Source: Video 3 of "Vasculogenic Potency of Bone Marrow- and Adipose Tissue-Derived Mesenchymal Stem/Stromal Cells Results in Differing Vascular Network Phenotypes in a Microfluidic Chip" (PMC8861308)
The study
The authors culture human umbilical vein endothelial cells (HUVECs) in fibrin gel in a microfluidic chip, alone or with either stromal cell type, and compare the resulting cultures.

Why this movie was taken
It is the control without supporting cells in the perfusability test. Living GFP-HUVECs (green), also seeded into the medium channels on day 3 or 4, are filmed on day 7. The gel channel (1.3 mm wide, 250 µm high) lies between two medium channels, separated from them by microposts. Fluorescent 2 µm yellow-green beads, also seen in green, are loaded into one medium channel, with a hydrostatic pressure difference between the two channels. Single widefield fluorescence view (EVOS FL), one image every 10 s for 3 min; no printed clock. Scale bar 1000 µm.

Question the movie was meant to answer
Where do the beads go over time, and do any pass through the cell structures in the gel?

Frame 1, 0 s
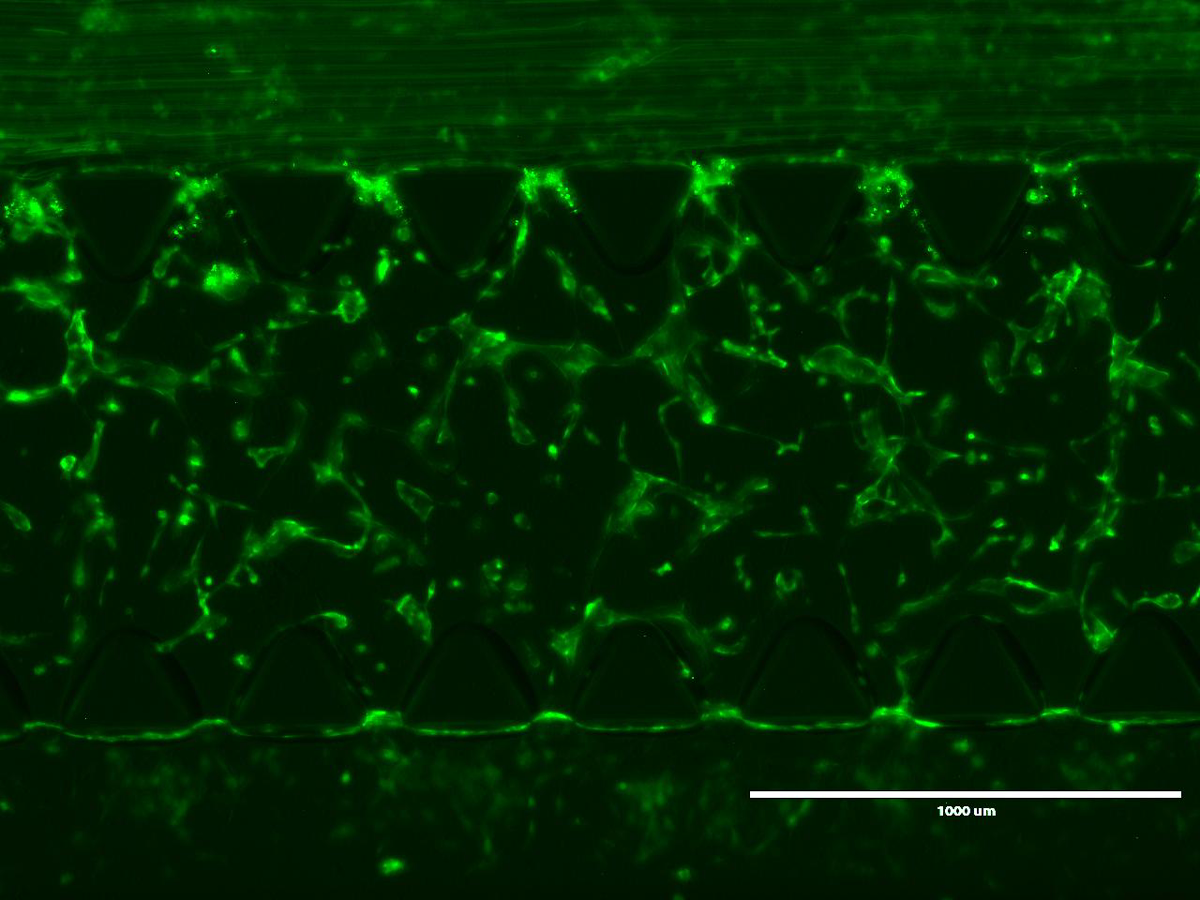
HUVECs embedded in fibrin normally elongate, join into cords, and hollow these out into lumens. If those lumens connect with each other and open through the endothelium at the gaps between posts, a pressure difference can drive fluid from one medium channel to the other. The 2 µm beads test that continuity: they should follow open lumens, whereas fibrin mesh is generally too fine to let them through, so they should pile up at closed entrances. No stromal cells are present here to support the vessels.

On day 7 the endothelium in the gel looks like a broken network. A few branched, multicellular segments span several cell lengths, and some have bright edges around a dimmer interior, suggesting local lumens, but many cells remain short, isolated or rounded, and no unbroken route across the gel is evident. Widefield imaging could hide connections at other depths. Beads are already flowing in the loaded channel, where they streak parallel to its wall, and bright granules crowd the gaps facing the gel, probably beads caught on or among endothelial cells. Some granules lie slightly deeper, including on one cluster just inside the gel, so shallow entry is possible. The opposite channel has a HUVEC-lined gel border and shows no bead streaks.

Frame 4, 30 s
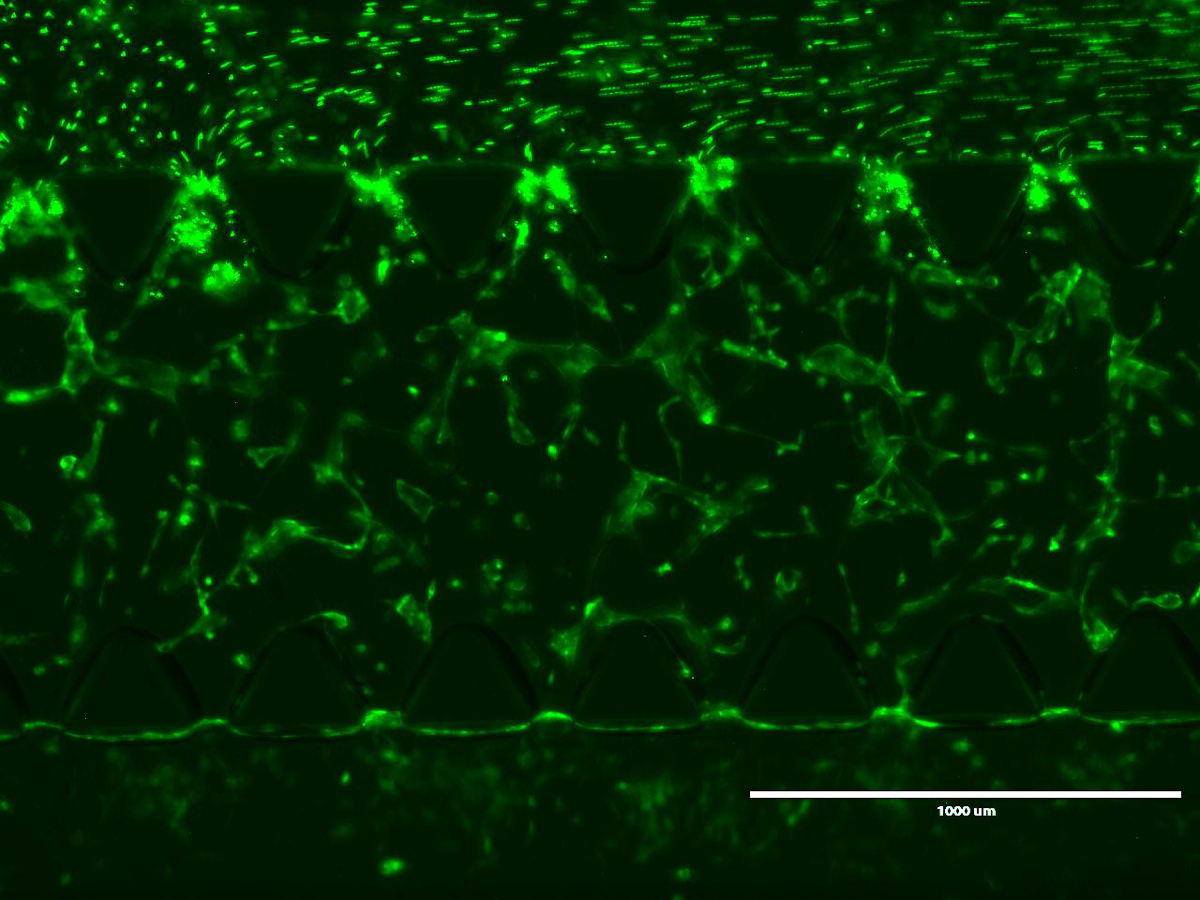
Fluid is now being drawn out of the loaded channel into the gel, but nearly all beads enter only a short way and stop. The lengthwise channel flow slows sharply, with long bead tracks shortening to dashes and near-points, probably as pressure evens out along that channel. As it fades, tracks near the posts bend and converge on several gaps, so a pressure-driven flow toward the gel persists.

Beads build up at these entrances. This confirms the shallow entry suspected earlier: at one gap they progressively fill a pocket between two posts, roughly 100–200 µm in, and a few lie slightly deeper. The pocket behaves like a blind-ended lumen, with water probably seeping out through its wall and the fibrin while beads stay behind. Some beads line the post edges, so leakage between gel and post is another possible route.

One bead gets much further. By 20 s a new bright point sits about 500 µm in, on a thin branch of a multicellular HUVEC segment, and it stays there at 30 s. It could lie inside the branch or just above or below it. The HUVEC segments otherwise keep their shape and do not fill, and no beads are visible reaching the opposite channel, which so far argues against a through-going lumen.

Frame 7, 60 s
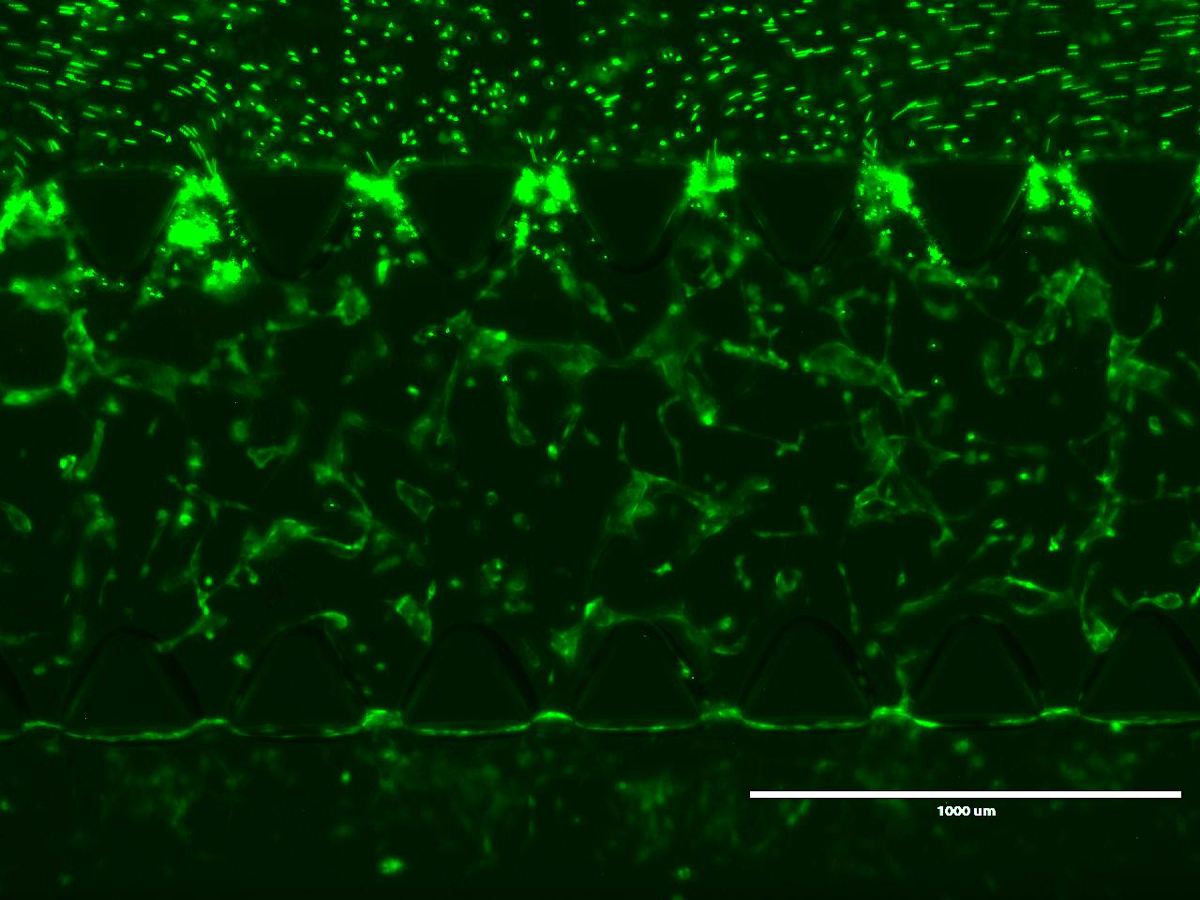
Fluid is still driven from the loaded channel into the gel, where most beads end in traps near the entrances but a few are carried much deeper. Channel flow has reorganised rather than stopped: the zone of near-stationary beads has shifted from one end of the view toward its middle, with slanted tracks on either side. Both ends of the channel now probably feed the gaps, as expected once lengthwise pressure evens out and the gel becomes the main outlet.

Retained beads thicken at most entrances. The pocket described earlier packs into a nearly solid mass, and the cluster just beyond it also gains beads. At other gaps, new beads follow post edges, reaching about 200 µm in at one, which strengthens the case for seepage along the gel–post boundary beside any endothelial opening.

By 40 s two beads lodge about 400 µm in, on or in a loop-shaped HUVEC tip with a bright rim and dim interior, and two more stop about 350 and 510 µm in. At 50 s a faint track about 90 µm long ends in a bead roughly 800 µm deep, and at 60 s another rests near 430 µm. Narrow paths therefore already reach past mid-gel. They could be fine lumens, fibrin defects or a gap along a chip surface. The large HUVEC segments do not fill, and no bead stream reaches the opposite channel.

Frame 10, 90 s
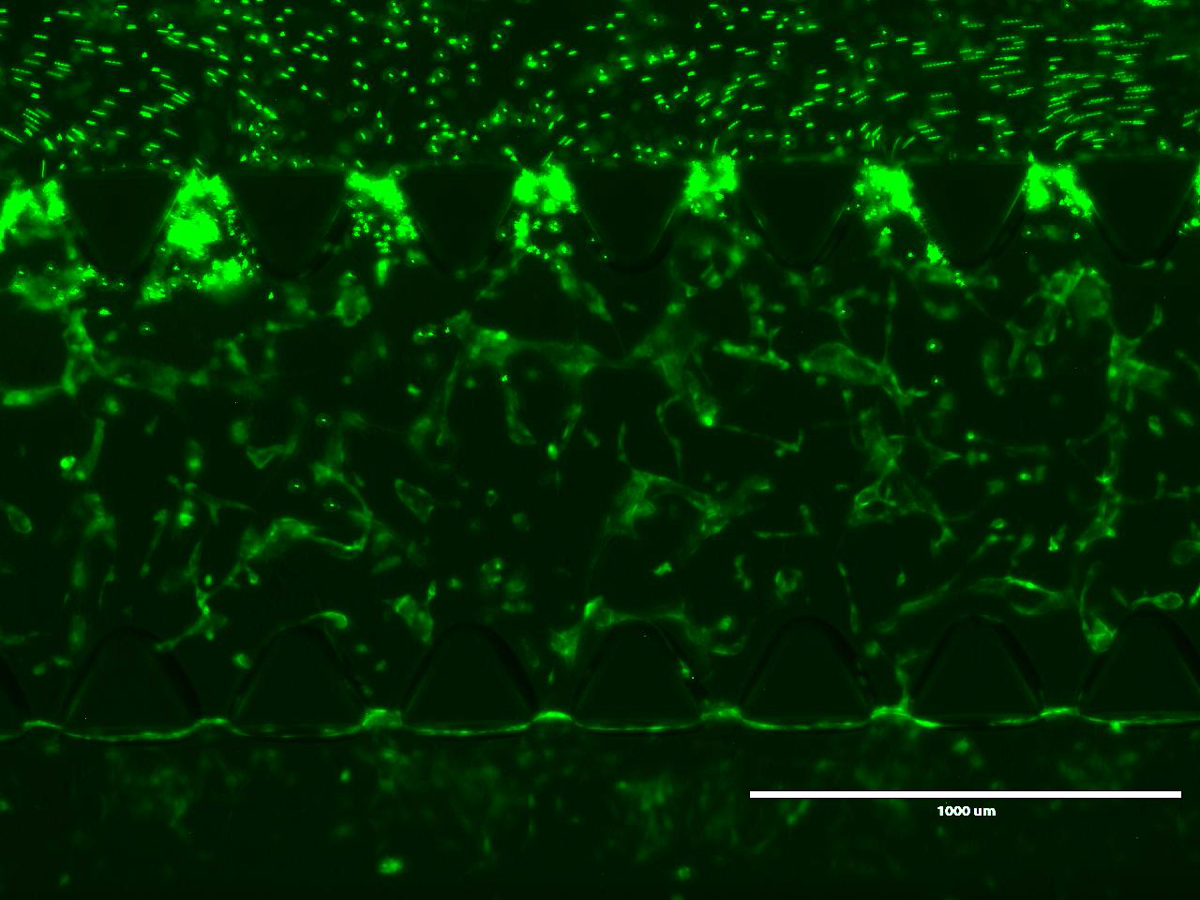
Fluid still enters the gel, and beads keep collecting at every entrance. The packed pocket spreads more slowly than before, probably because trapped beads now clog it, while several other gaps gain beads at least as fast as in the previous half minute. Inflow has probably shifted between entrances rather than failed, although beads stacked in depth would hide some of the pocket's gain.

Beads also spread past this plug. They cover the cluster beyond it, brighten a second patch by the neighbouring post and speckle the cell cluster inside the adjacent gap. Another gap gains separate beads behind its plug. This suggests a loose, branching space around cells and posts rather than one sealed lumen, so "blind-ended lumen" now looks too simple.

Deep transport continues. At 70 s a faint, nearly straight track about 240 µm long runs from roughly 400 to 640 µm deep, away from the loaded channel and roughly in line with the bead that stopped near 800 µm. No HUVEC walls are visible along most of it. At 80 s a shorter track leads from behind a plug into a rounded HUVEC cluster just past the posts, and new beads sit at about 350–400, 600 and 750 µm, still in place at 90 s. A narrow path thus carries single beads to mid-gel, but the larger HUVEC segments do not visibly fill and none clearly reach the opposite channel.

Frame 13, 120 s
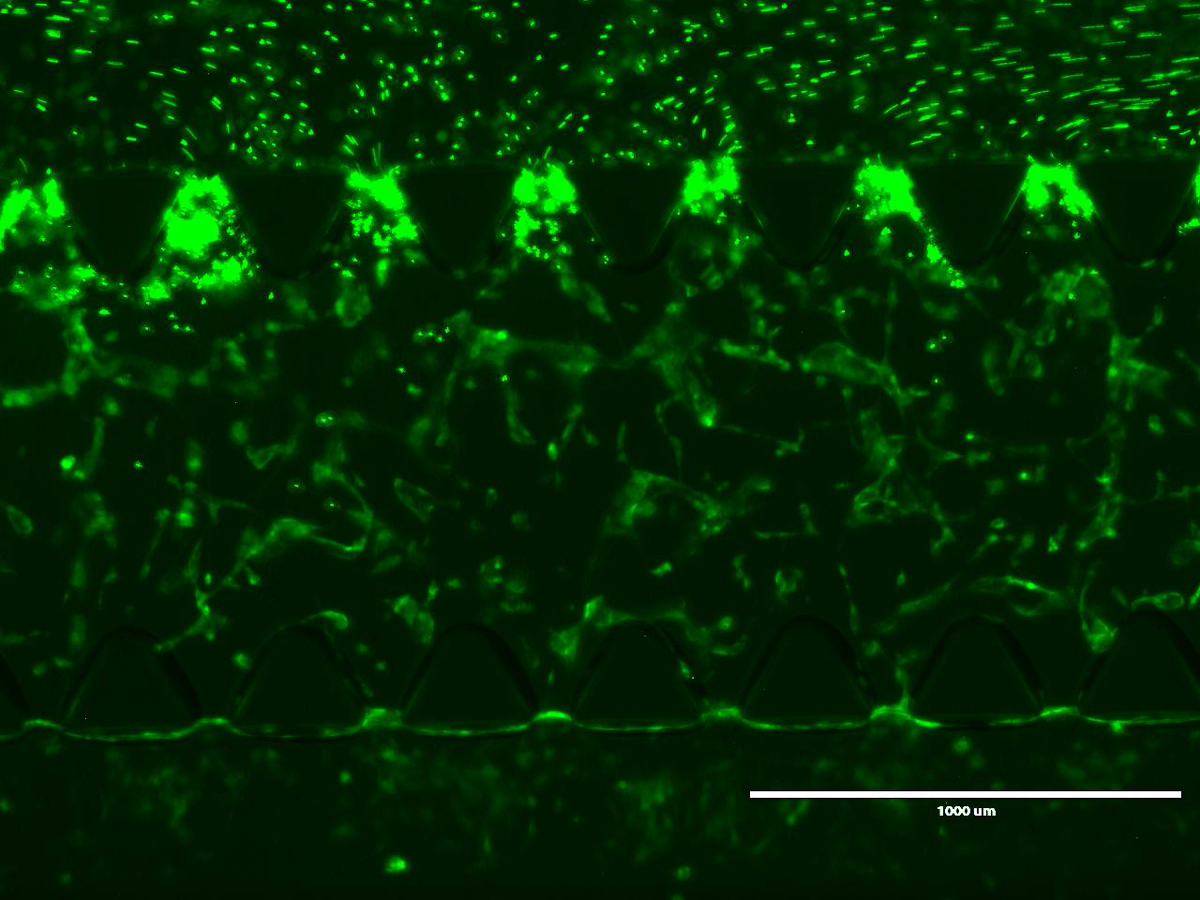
Individual beads keep getting through narrow paths in the gel, although nothing yet amounts to perfused vessels. At 110 s a thin, curved track about 170 µm long runs from beyond one plugged gap to roughly 390 µm deep, very likely a bead caught moving during the exposure. It ends at the loop-shaped HUVEC tip that already holds beads, where another is seen at 120 s. No distinct HUVEC walls border the track, so the route could be a fine lumen or a defect in the fibrin. Even if it opens into that tip, widefield cannot show whether the beads lie inside it.

Other paths are used again. At 100 s a streak about 60 µm long points at the spot about 600 µm deep where a bead stopped at 80 s, close to the line of the 70 s track, and by 110 s several beads have gathered there as a small bright group beside a HUVEC end. Another bead lodges about 700 µm in at 100 s, one reaches about 485 µm by 120 s, and several settle 330–390 µm deep just beyond the packed pocket. Repeated arrest at the same places suggests that these paths narrow or end.

Short tracks again converge on the packed pocket at 100 s, and several gaps still draw beads at 120 s. The larger HUVEC segments show no continuous filling, and no beads clearly emerge in the opposite channel.

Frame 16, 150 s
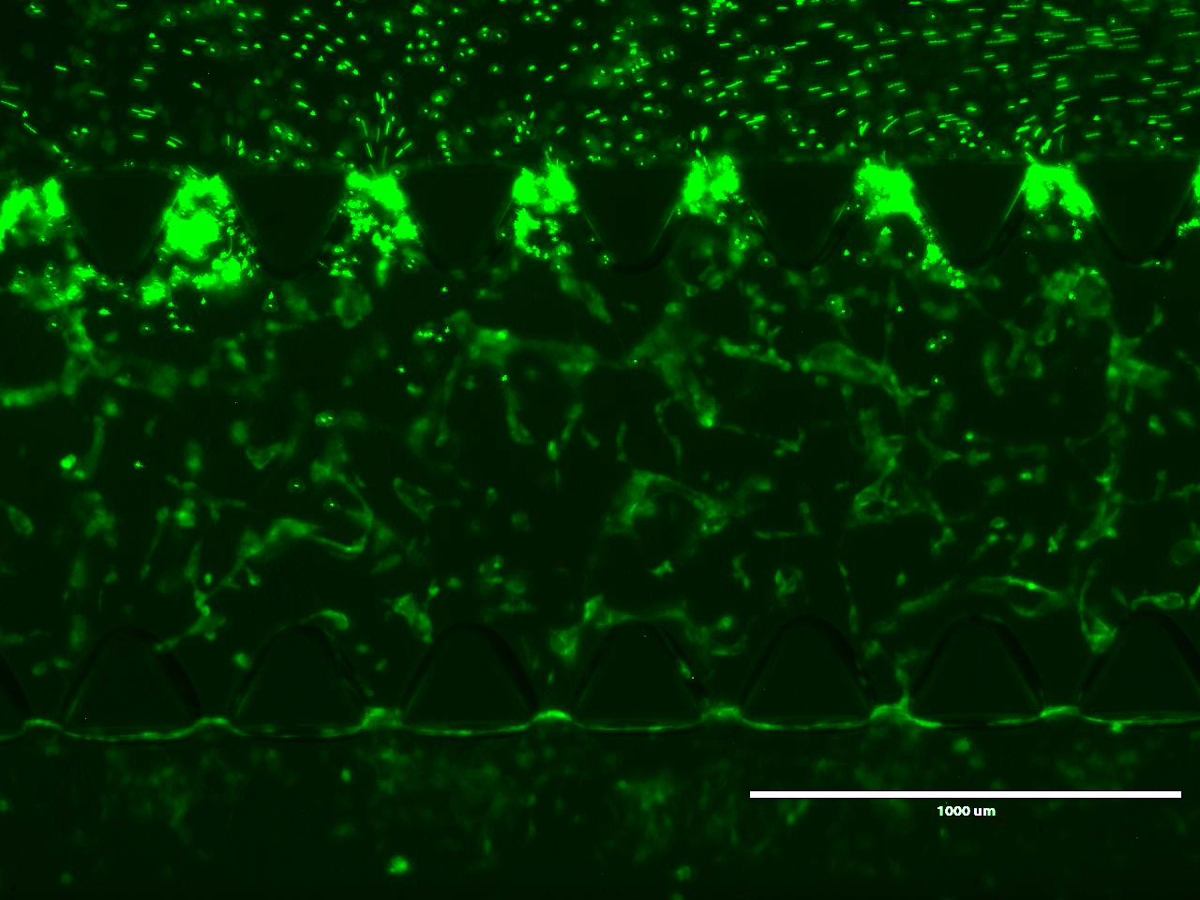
The gel keeps drawing fluid while holding back nearly all the beads, so water moves much more freely through this HUVEC-only culture than 2 µm particles do. Tracks still bend toward several gaps, and at 150 s they fan inward onto the third gap in view, where more beads lodge within and beside the plug. Inflow therefore persists through or around packed beads. The plugs are probably porous, with fibrin and leaky cell borders carrying the water onward. The bead-covered area at the entrances grows only about half as fast as in the previous half minute, so bead delivery may be falling, though beads stacking in depth would look similar.

Penetration continues bead by bead. At 130 s three new beads rest about 330–380 µm in, at 140 s one lodges about 470 µm in, on or near a thin bridge of a branched HUVEC segment, and at 150 s one stops about 350 µm in, next to a thin HUVEC process. Also at 150 s, a curved track about 70 µm long runs past the packed pocket into the bead cluster beyond it, showing a bead moving around the plug. No comparably long track is visible deeper in the gel, and the beads lodged deeper stay put. At one image per 10 s, brief passages could be missed. The larger HUVEC segments remain unfilled, and no beads clearly emerge in the opposite channel.

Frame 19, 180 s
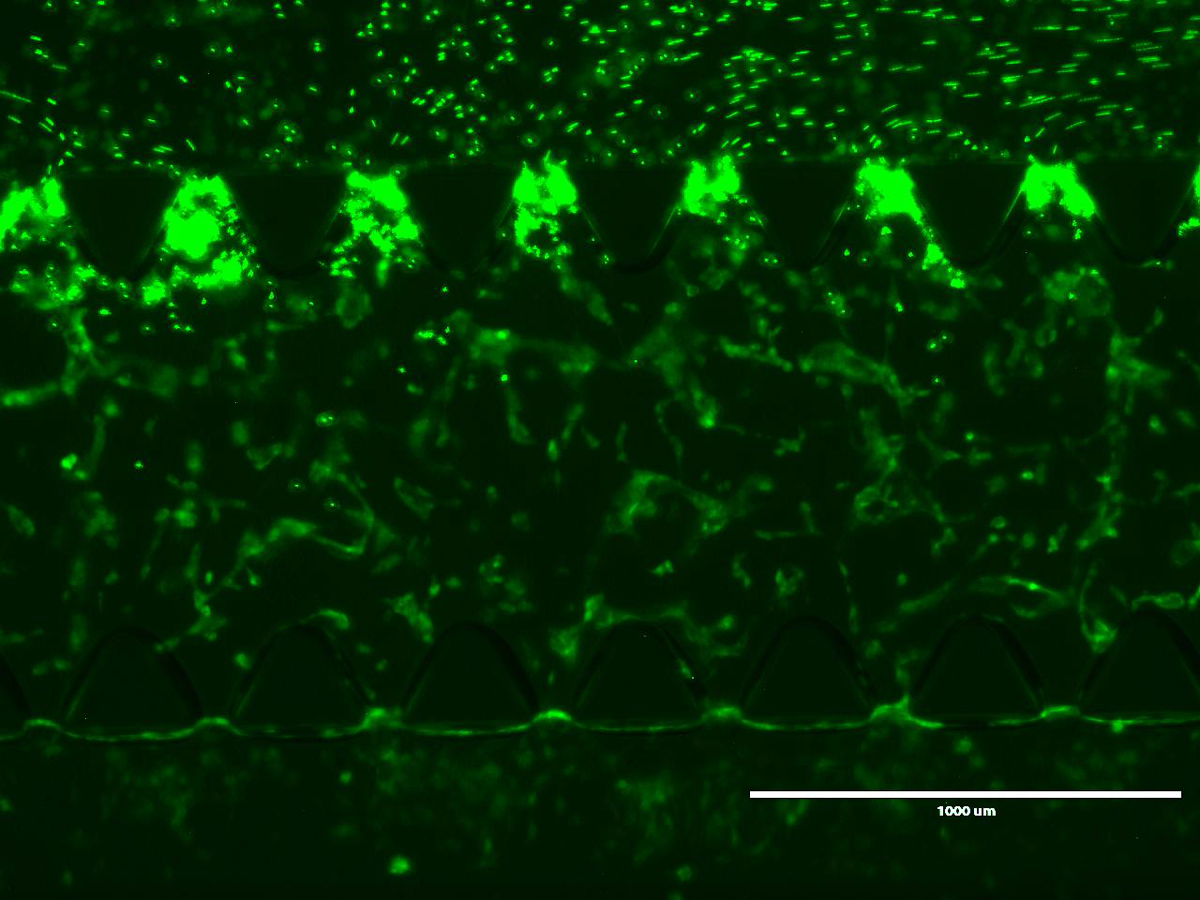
Fluid is still being forced into the gel as the recording ends, and a few beads keep slipping past the plugs without opening a route across. The bead that lodged beside a thin HUVEC process about 350 µm in is joined by another: a short streak appears there at 160 s, then settles as a small bead group. Repeated arrest at the same spot suggests a narrow path that tightens or ends there. It could be a fine lumen or a fibrin defect along the process, and the movie cannot separate them. By 180 s a few more beads also sit beyond the plug of the neighbouring gap and by a nearby post.

The larger HUVEC segments show no filling, the deepest beads do not advance from about 800 µm, and no beads clearly emerge in the opposite channel. The cells have lost much of their sharpness since the start, through focus drift or gel movement, so lumen outlines can no longer be judged well, although lodged beads remain distinct. Over these 3 min, this HUVEC-only culture therefore shows no evidence of continuous, perfusable vessels at 2 µm, although water evidently drains into it. One image every 10 s could miss rare passages.

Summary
HUVECs in fibrin can form cords and hollow them into vessels, but fluid-borne beads cross only if the lumens join and open at both channels. At 0 s this stromal-free culture holds branched segments, some with possible local lumens, among many isolated or rounded cells. Beads streak along the loaded channel and already dot the gaps. By 60 s lengthwise flow has slowed, tracks bend into the gaps, and beads pack the entrances, so pressure drives fluid into the gel while most beads are held back. A few go deeper from early on: one lodges on a HUVEC branch about 500 µm in by 20 s, two at a loop-shaped HUVEC tip about 400 µm in by 40 s, and one about 800 µm in at 50 s. Tracks at 50, 70, 80, 100, 110, 150 and 160 s show single beads moving through narrow paths, some of them reused, and then apparently stopping. Inflow continues to 180 s, probably draining through porous plugs, fibrin and leaky cell borders, while the larger HUVEC segments remain unfilled.

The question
Most beads stay in the loaded channel or collect in the gaps and the first 100–300 µm of gel (60, 90, 150 and 180 s). A few reach about 350–800 µm (20–180 s). None clearly emerge in the opposite channel, so the movie shows no through-going perfusion, whereas in the companion bone marrow stromal co-culture movie many beads stream along that channel. That part is answered fairly clearly for this view and 3 min, and fits other work in which endothelial cells alone did not form perfusable networks in fibrin devices (PMC6944695). Whether beads pass inside cell structures is answered only partly: the tracks prove movement within the gel, and some beads stop on HUVEC structures, but fine lumens, fibrin defects and gaps along posts or chip surfaces look alike in widefield. Rare passages between images could be missed.

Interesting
First, water drains into the gel while beads are retained. Fibrin and leaky endothelium could carry it, so fluid flow alone would overestimate vessel perfusion. I am fairly confident of the inflow, less so of its route. Fluorescent dextrans of several sizes, with a cell-free gel as control, would test this.

Second, entrances differ: one gap fills a deep pocket by 60 s, whereas others trap beads nearer the channel or along posts. HUVECs may open or invade unevenly, or the gel may detach locally. I am unsure which. Confocal stacks with VE-cadherin and labelled fibrin would separate them.

Third, the larger HUVEC segments with apparent lumens do not fill, yet single beads stop at a loop-shaped tip and on thin branches. Most lumens may be closed off from the channel while a few narrow ones connect, or those beads may lie outside the cells. Confidence is moderate for the lack of filling and low for beads inside cells, as the cells also lose focus. Confocal cross-sections, and beads or dye microinjected into a segment, would show whether it is hollow and where it ends.

